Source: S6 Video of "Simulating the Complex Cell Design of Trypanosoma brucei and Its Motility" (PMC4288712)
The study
The authors build a computer model of the parasite Trypanosoma brucei, an elastic spindle-shaped cell body with an attached flagellum in a simulated fluid, and compare its swimming with that of live cells filmed by high-speed microscopy.

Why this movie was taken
It compares a live cell whose flagellar beating is altered with the model. Top: unlabelled bloodstream-form cell, greyscale light microscopy, 250 frames per second, in high-viscosity medium; RNA interference depletes DNAI1, a dynein outer-arm motor protein of the flagellum. The outline of the grey image area differs between frames; the paper does not explain this. Bottom: simulated bloodstream-form cell (red body) in a confining tube, with a bending wave imposed along its flagellum from the posterior end to the free anterior tip. The paper gives no colour key; the pale line on the body is probably the model flagellum. In this species the posterior end is thick and the anterior end thin, with the flagellum extending beyond it. No clock or scale bar; playback speed not stated.

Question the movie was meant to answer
How do the live and the simulated cell move and change shape, in which direction do they travel, and how alike are they?

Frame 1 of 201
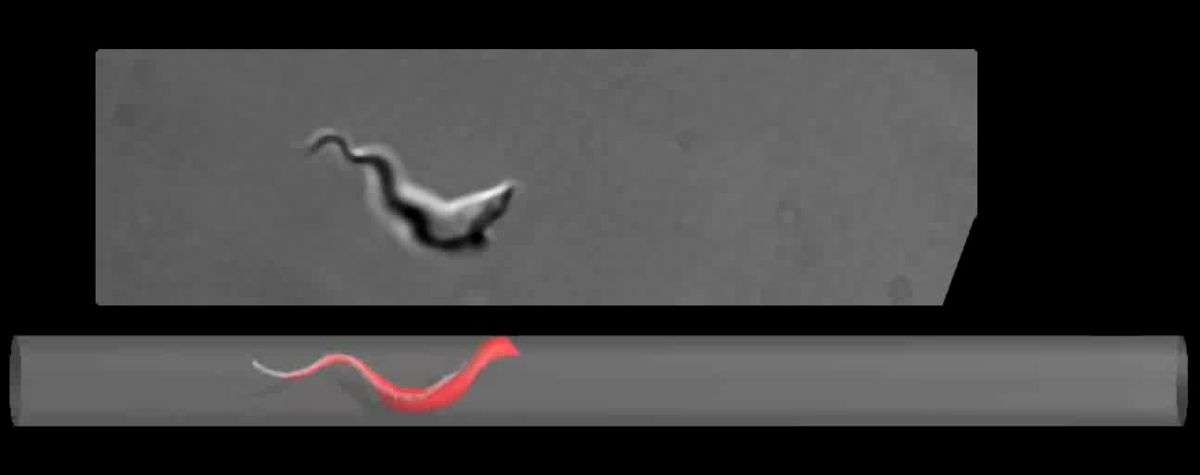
This *Trypanosoma brucei* cell swims with a single flagellum that leaves the flagellar pocket near the thick posterior end, runs attached along the body, and extends freely beyond the thin anterior end. Dynein motors slide the axoneme's microtubule doublets against one another, and because the flagellum is fastened to a flexible, microtubule-supported cortex, its bends deform the whole cell. In normal cells, waves mostly run from tip to base and drive the cell flagellum-first. In earlier work, interfering with DNAI1, an essential part of the outer dynein arms, shifted the flagellum toward base-to-tip beating and backward swimming [PMC9536576, PMC11321045]. The movie tests whether imposing such a wave on an elastic model cell reproduces the motion of the live knockdown.

The live cell is strongly bent now: its slender anterior carries short, tight undulations, while the thick posterior half folds into one broad curve with a small dark knob on its outer side, probably where the attached flagellum bulges from the body. The model cell has the same orientation, with its free flagellar tip at the thin end, but its bends are smoother and longer, giving an S-like body. The knockdown flagellum therefore still holds bends, but a single frame cannot show which way they travel or whether either cell is moving.

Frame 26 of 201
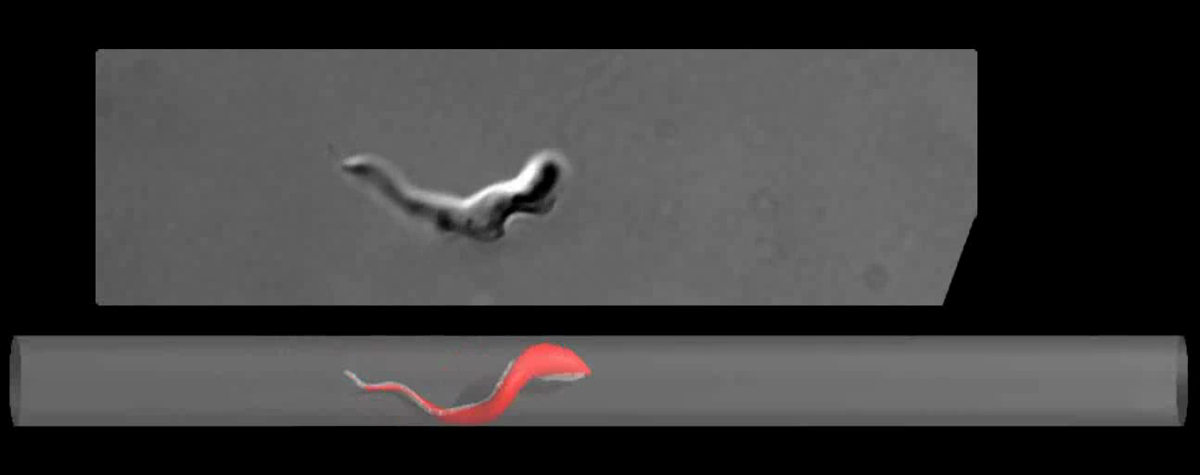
The knockdown cell is now backing up, thick posterior end first, driven by flagellar bends that run from base to tip. The knob beside the posterior half slides toward the anterior as the cell moves the other way by about a quarter of its visible length, and a second looped bulge forms behind it and follows. Drag on bends passing anteriorly pushes the body backward, as expected when inner-arm dyneins still power base-to-tip beating. The bulges are probably arcs of the attached flagellum standing out from the thick body. The anterior undulations flatten, either because bends weaken there or because that region tilts out of focus.

The model also moves posterior-first, about a third farther across the view. Its shape nearly repeats every four frames, and its posterior slips back a little within these cycles, so each imposed wave pushes it in small steps. Its flagellum runs along the near side at first and comes into view beneath the posterior from about the middle of the interval, so the body probably rolls, as expected from an obliquely attached flagellum.

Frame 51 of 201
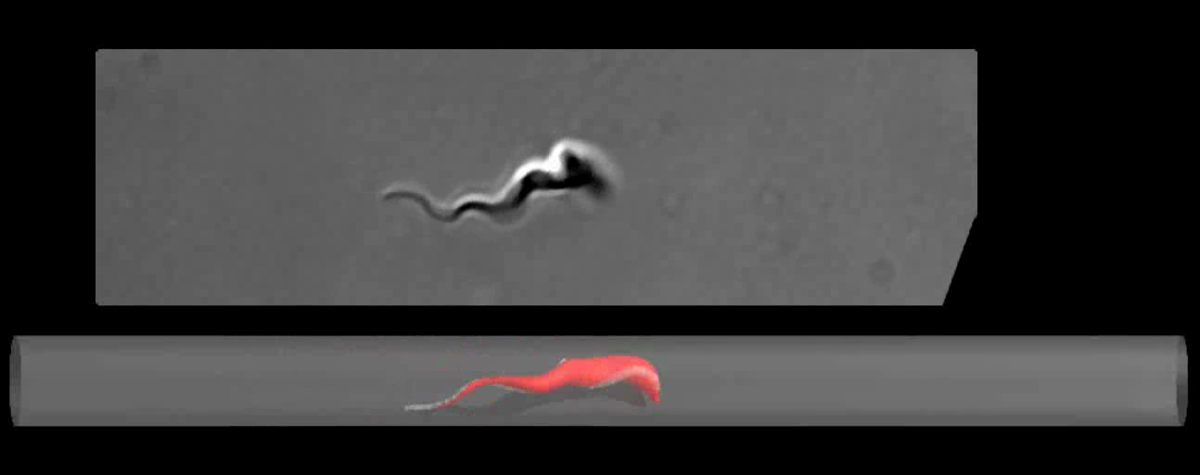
The knockdown cell keeps backing up as successive bends pass along its flagellum from base to tip. The first knob runs along the thin anterior as a shrinking dark dot and fades near the tip, while the second bulge follows it and becomes the bend where the body thins. A rounded loop swells beside the thick half and then blurs away, and a new bend curls the posterior end. The bulges slip gently opposite to the cell's travel, as expected when a wave slides through viscous fluid while pushing the body the other way.

The slender anterior straightens, then regains clear undulations. Its earlier flattening was therefore temporary and not a lasting loss of bending, though refocusing may contribute. The posterior end blurs as the anterior sharpens, probably because the cell tilts or rolls.

The model also travels posterior-first, somewhat farther. Its deep S-bend opens out, its posterior hooks over, and its flagellum stays in view beneath the posterior from beat to beat, supporting rolling. Direction and posterior hooking match, but the live cell carries tighter, more numerous bends, so its actual wave probably has a shorter wavelength than the imposed one.

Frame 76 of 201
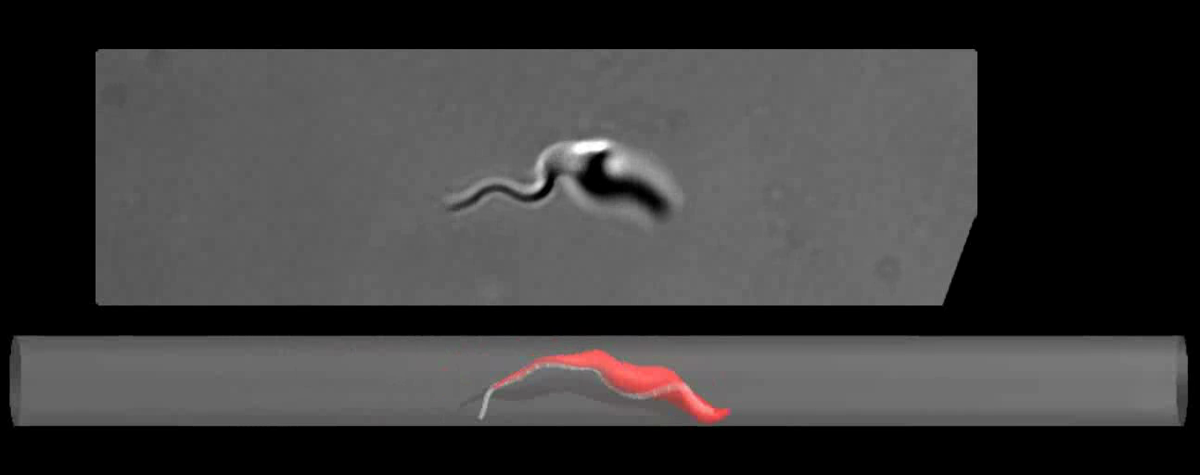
The knockdown cell still backs up, now driving a single large bend through its thick half. The posterior hooks sharply over, then swings out toward the direction of travel, while the shoulder behind it stays almost in place in the view as the cell slides past. Relative to the body, that bend therefore shifts anteriorly, consistent with base-to-tip propagation. The thin anterior keeps its short undulations and the tip flicks from side to side, so inner-arm dyneins probably power beating along the whole flagellum. The posterior stays blurred while the anterior stays sharp, suggesting that it swings out of the focal plane.

The model also moves posterior-first, this time about as far as the live cell, so its earlier lead was not constant. It beats throughout, its arch deepening and flattening again about every four frames. From one beat to the next its flagellum shifts from beneath the posterior onto the near side along most of the body, a slow change that the beat alone would not give, which strengthens the case for rolling. It again lacks the live cell's tight anterior bends.

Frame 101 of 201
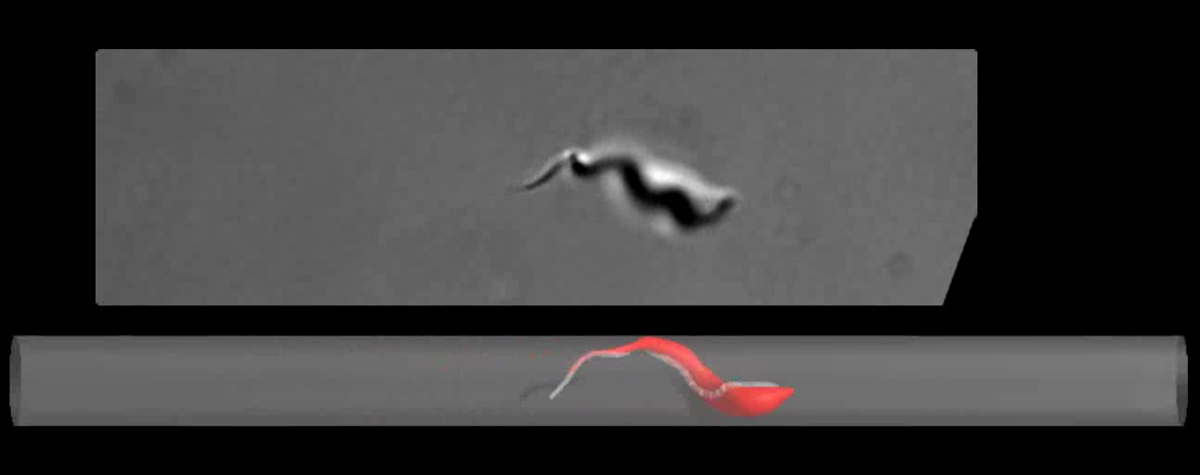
The knockdown cell keeps backing up as its base-to-tip wave renews itself: a fresh bend forms at the thick posterior while older bends leave through the anterior. The shoulder hardly moves through the view while the cell slides past it, and it ends as a tight kink where the thin anterior begins. Behind it, the nearly straight posterior develops new tight bends and the end hooks over. The short anterior undulations shrink to one slight bend, and the tip briefly curls into a bright dot, as expected if waves run off the tip, although a turn out of the plane could contribute.

The model backs up about as far, its body deepening into a high arch and flattening again with every four-frame beat and slipping back slightly as it does so. Its flagellum stays in view across the near side, so it probably turns little further here. Both cells end with the posterior hooked the same way, but the model holds one long arch where the live body carries several tight bends, supporting a shorter live wavelength.

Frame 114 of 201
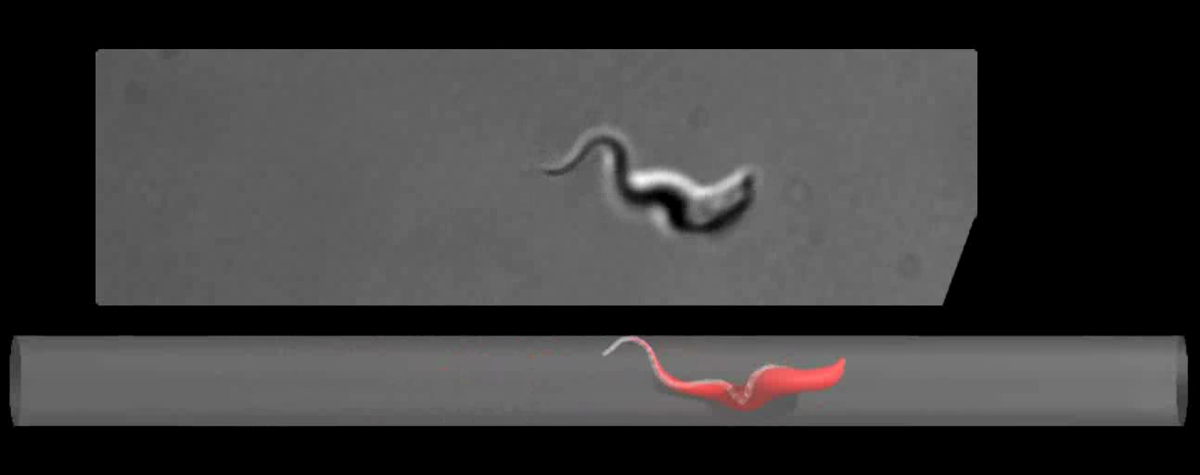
The knockdown cell runs its base-to-tip wave out through the thin anterior. The tight kink where the body narrows slides smoothly to the flagellar tip and flattens there, while the next bend follows anteriorly and grows into a tall, rounded crest, probably because the slender end offers less elastic resistance. The posterior turns further up as its interior and edges sharpen, suggesting that it tilts or rolls back into focus. The cell still moves posterior-first, but gains less than a tenth of its visible length, a slow stretch compared with its earlier advance; part of this may be projection as the posterior turns up.

The model backs up about three times as far in the view. Its body alternates between arched and notched shapes about every four frames, so it beats fast relative to this playback and its wave is harder to follow. It ends like the live cell, with an anterior crest, folded mid-body and upturned posterior. That sharp mid-body notch weakens my contrast between one long model arch and tight live bends, which depends partly on beat phase.

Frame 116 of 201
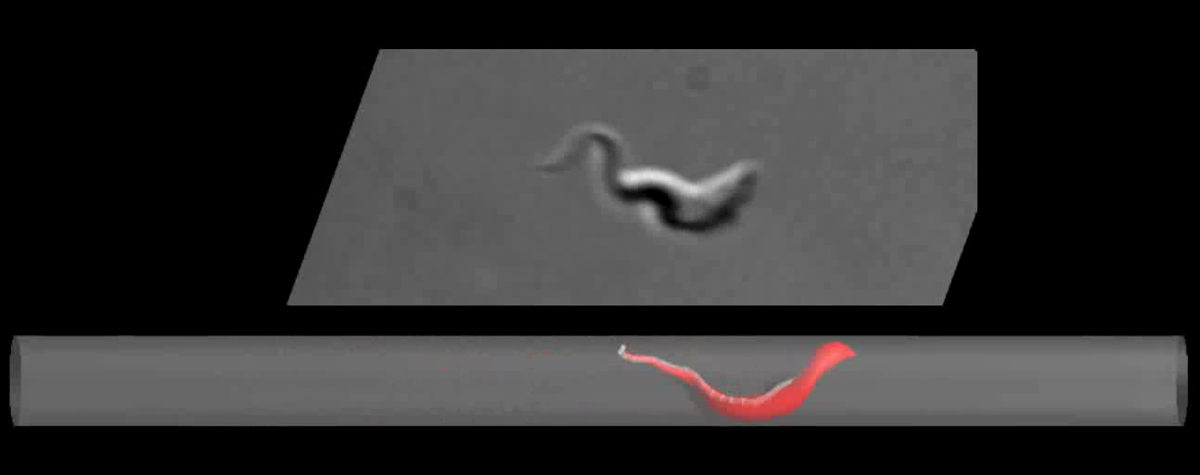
The knockdown cell barely advances its beat here. The rounded anterior crest and the fold behind it shift slightly toward the flagellar tip while the body keeps its shape, so the base-to-tip wave probably continues slowly. The anterior and posterior end soften, more likely from refocusing or sample movement than from a loss of bending.

Specks jump far toward the posterior while the almost unchanged cell stays put, a shift no flagellar stroke could cause. They move together with the image edge, so they probably lie in the optics, with the image re-aligned after a stage move. They therefore cannot serve as markers of medium flow.

The model sheds its anterior crest off the flagellar tip, then its mid-body notch opens abruptly into a broad trough as the posterior lifts and hooks over, gaining a little distance. These two frames cover about half of its four-frame beat, so its wave advances through much more of its cycle than the live one does.

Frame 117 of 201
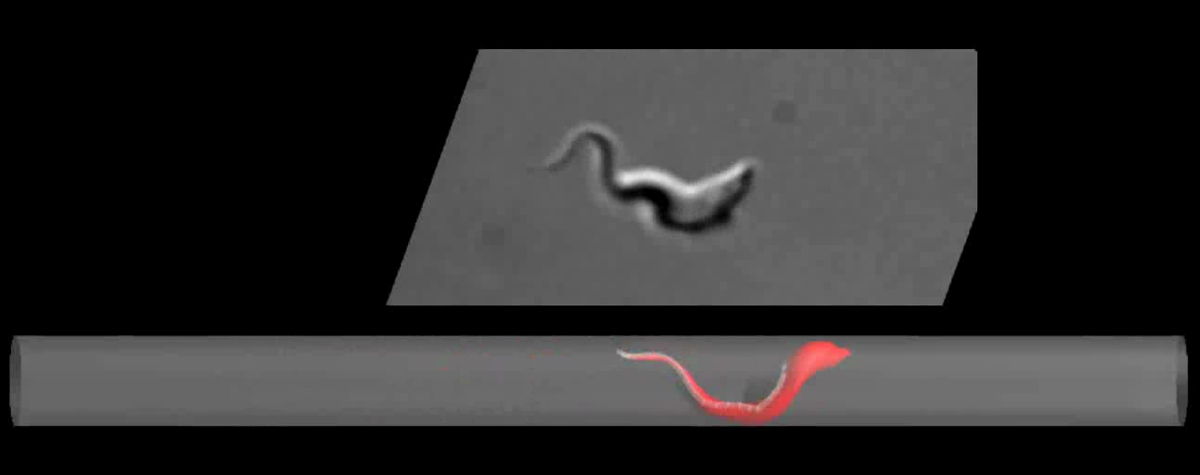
The knockdown cell holds its beat almost still over this single frame: the anterior crest, the fold behind it and the upturned posterior keep their shape and place, so no wave progress or backward travel can be read here. Its thin flagellar tip and posterior edges become crisp again, so the softening one frame earlier was probably blur from sample movement, not weaker bending or a tilt of the cell.

Specks again shift far toward the posterior, by the same amount and direction as the image edge, while the cell stays put. This supports specks fixed in the optics and images re-aligned around a stage move, so they cannot report fluid flow.

The model changes more: its trough steepens on the posterior side, a rounded shoulder forms in the anterior, and more flagellum shows along the near side, as bending and probably some rolling continue. Its posterior slips back very slightly, consistent with small setbacks within each beat.

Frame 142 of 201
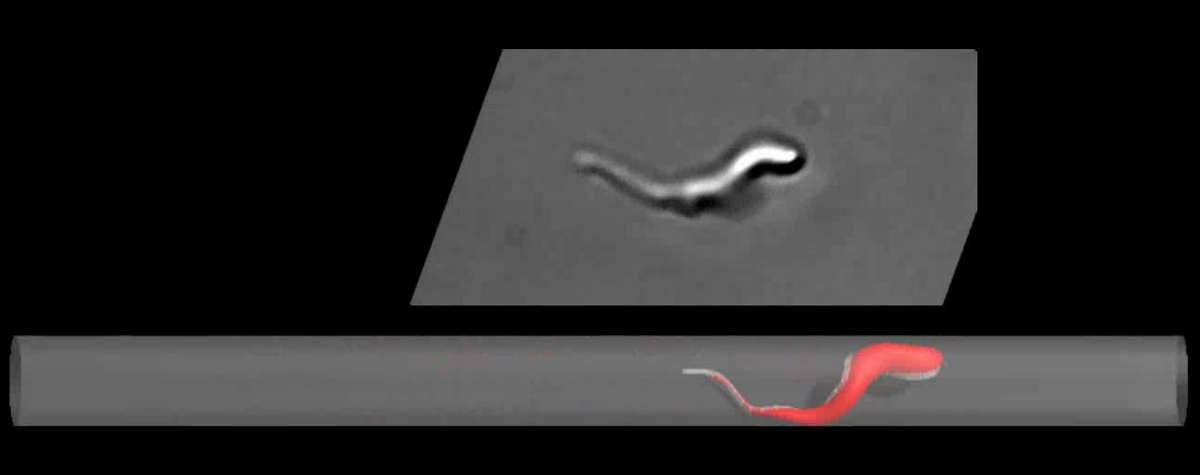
The knockdown cell completes another base-to-tip stroke and backs up as it does so. Its anterior crest runs off the flagellar tip and is replaced by a smaller bend, while a knob under the thick body slips anteriorly as the posterior advances. The posterior then swings outward, and a rounded loop swells beside it before fading into a diffuse shadow. This is probably a bend of flagellum and flexible cortex turning out of the focal plane, so the smooth final outline need not mean that beating has weakened. The same knob, loop and straight anterior appeared together once before, a little over 100 frames ago, so the cell has probably rolled once round its long axis. If re-alignment holds the medium still, the advance is about a fifth of the cell's visible length.

The model travels about twice as far in the view. Its posterior alternates between pointed and blunt with each beat, while flagellum gradually reappears beneath it, as it did early in the movie. That repeat, roughly 110 to 120 frames later, suggests that the model has also completed about one roll. Both cells end with a broad trough and raised posterior. Because projection can hide live bends, their number is a weaker guide to wavelength than I suggested.

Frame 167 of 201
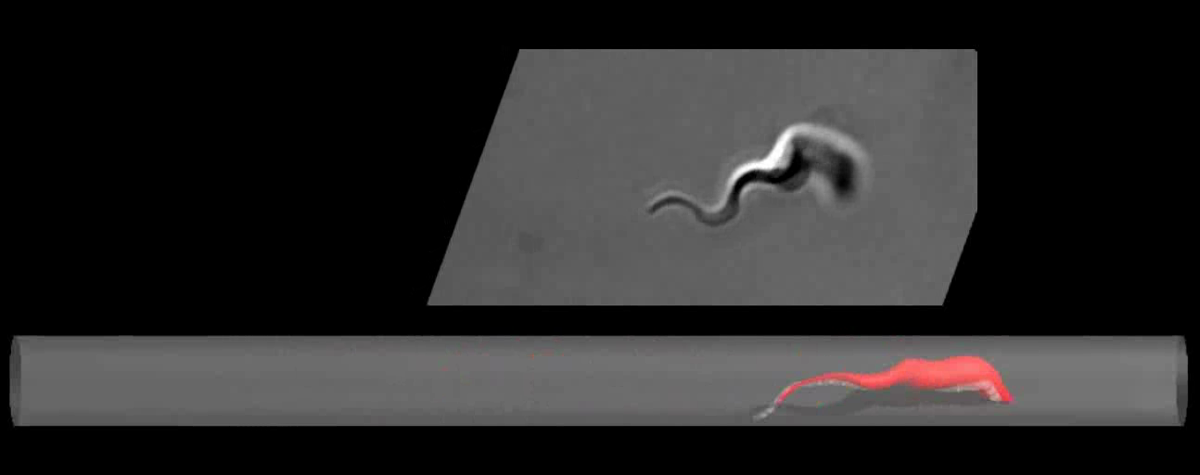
The knockdown cell starts another base-to-tip stroke and keeps backing up, gaining roughly a quarter to a third of its visible length if re-alignment holds the medium still. Bends reappear along the smooth body, and the deepest then stays almost fixed in view while the cell slides past, so it moves anteriorly along the body. The flagellar tip curls sharply and then uncurls as the anterior undulations sharpen, so beating had not weakened; the bends had probably been hidden by projection or focus. The posterior extends and hooks over into a broad, blurred fold, probably swinging out of the focal plane while the anterior comes into focus. This closely repeats its posture and focus about 106 frames ago, as expected if the whole cell rolls steadily while it beats.

The model travels about as far this time. It beats about every four frames, and between matching beat phases its trough gives way to an arch and its flagellum stays beneath the posterior, so it too continues the sequence of its earlier turn. Both cells end with the posterior hooked the same way, but the live anterior carries tighter bends, again favouring a shorter live wavelength.

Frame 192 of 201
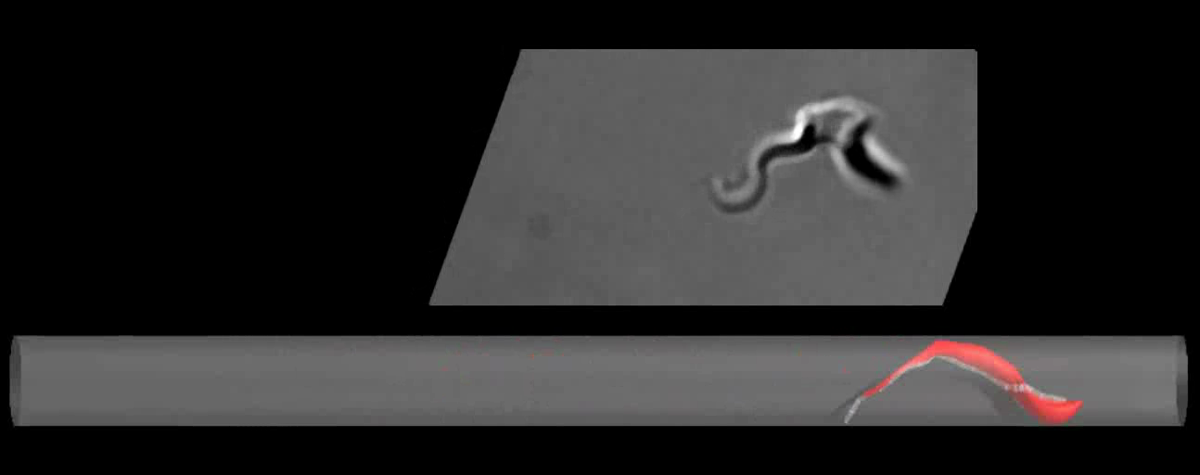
The knockdown cell sends another complete bend from base to tip while backing up, gaining about a fifth of its visible length. The anterior trough runs into the flagellar tip, curls it and flattens out; the next bend then deepens where the body narrows and takes its place. This second bend moves through the view opposite to the cell's travel, as the early knobs and the anterior crest did, which is stronger evidence of base-to-tip propagation than bends that only stay in place. Behind it the thick body rises into a high arch, then a new fold cuts into it. The posterior swings out and sharpens as the tip softens, probably as the cell tilts or rolls.

The model travels roughly one and a half times as far, slipping back slightly within its beats. Its body arches higher, and its flagellum passes from beneath the posterior across to the near side over several beats, repeating an earlier stage of its turn and so supporting rolling. Both cells end arched with the posterior sloping away, but the live anterior hooks into a tight U, so the match is best in direction and overall posture.

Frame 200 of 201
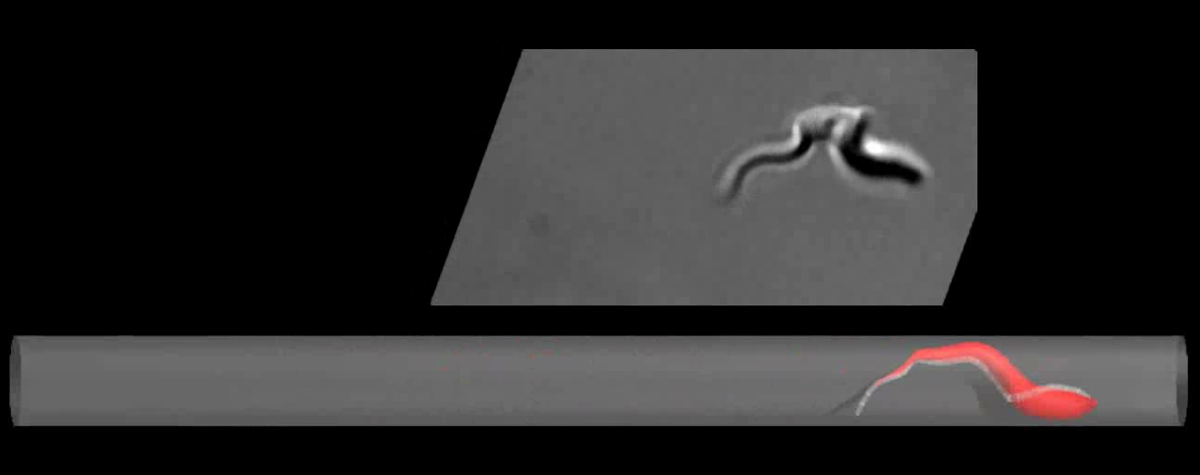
The knockdown cell runs a bend off its flagellar tip while its thick posterior pushes outward, the last visible piece of base-to-tip beating here. The tight anterior U uncurls into a shallow, downturned end, and the posterior swings up and extends by roughly an eighth of the cell's visible length. The arched mid-body and its fold stay nearly fixed, so this is mostly reshaping, with little whole-cell travel.

The model changes shape abruptly, returns after four frames to nearly its starting form slightly farther posterior-first, then takes one more step and stops changing. The sudden stillness is probably the simulation's end, not a stalled wave. The four-frame return is its usual beat, coarsely sampled. Its flagellum keeps the same place from one such return to the next over these few frames, so its slow passage round the body earlier came from rolling and not from twisting within each beat.

Overall, both cells back up with hooking, arching bodies and each turns about once in a little over 100 frames. The live anterior bends more tightly, and its beat lasts roughly 15 to 22 frames against about four in the model.

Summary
*Trypanosoma brucei* swims by bending a flagellum that is attached along its flexible body, so each flagellar wave also bends the cell. In other work, disturbing DNAI1 shifted beating toward base-to-tip waves [PMC9536576]; inner-arm dyneins probably power them. The knockdown cell behaves this way throughout. Bends form at the thick posterior, pass toward the thin anterior and leave at the flagellar tip (frames 1–51, 101–130, 167–192), roughly one every 15 to 22 frames, while the cell backs up, posterior first. From frame 1 to 200 it gains about two visible cell lengths, if image re-alignment around the stage move (114–118) holds the medium still. Its postures and focus return after about 106 frames (31–67 against 137–171), so it probably rolls about once in that time. The model cell, driven by an imposed posterior-to-anterior wave, also backs up, about 1.4 times as far in the view, or 2.3 of its own lengths. Its shape repeats about every four frames, with small setbacks, and its flagellum passes slowly round the body, about one turn per 112 frames. It stops changing at frame 197.

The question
The movie largely answers this. Both cells travel posterior-first from frame 1 to 200, both turn about once in a little over 100 frames, and both arch, trough and hook at the posterior, with similar postures at frames 142 and 200. Base-to-tip bend travel in the live cell is well supported, because many bends move opposite to the cell's travel. The cells differ in the anterior, where live bends are tighter (1, 76, 192), and in the beat: the live cell makes about five to seven beats per turn and the model about 28, so the live cell gains roughly 16% of its length per beat and the model about 5%. Absolute speeds and frequencies need a clock and scale; only if no filmed frames were skipped would the live beat be about 11–17 per second. Image re-alignment makes the live distance uncertain, and one cell cannot show how typical the match is.

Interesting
First, the live cell gains about three times more per beat than the model. Forward-swimming cells in other work made about eight beats per turn, and their faster swimming in methylcellulose was attributed to loose, quasi-rigid polymer networks [PMC3499580]. The medium may likewise give this cell grip that a simple simulated fluid lacks, and some live bends do stay almost fixed while the body slides past (76–101, 155–175), although others slip backward. The model's wave shape could instead be the cause. Confidence is moderate for the difference, as the model may be undersampled, and low for the cause. Tracer beads at matched viscosity with and without polymer would test it.

Second, the live anterior bends more tightly than the model's (1, 76, 192). The imposed wave may be too long, or the model's slender end too stiff. I am fairly sure of the difference, but not of its cause. Measuring curvature along the flagellum in 3D, then varying model wavelength and stiffness separately, would help.

Third, both cells probably roll as they back up. Cells beating base-to-tip in other work also rotated while moving backward [PMC3499580], and the live posterior and anterior here repeatedly trade focus (51, 76, 167, 192). Confidence is high for the model, whose flagellum is seen passing round, and moderate for the live cell, which shows hardly more than one repeat. Its sense of turning cannot be read. Multifocal imaging of a labelled flagellum would show whether the two turn the same way.

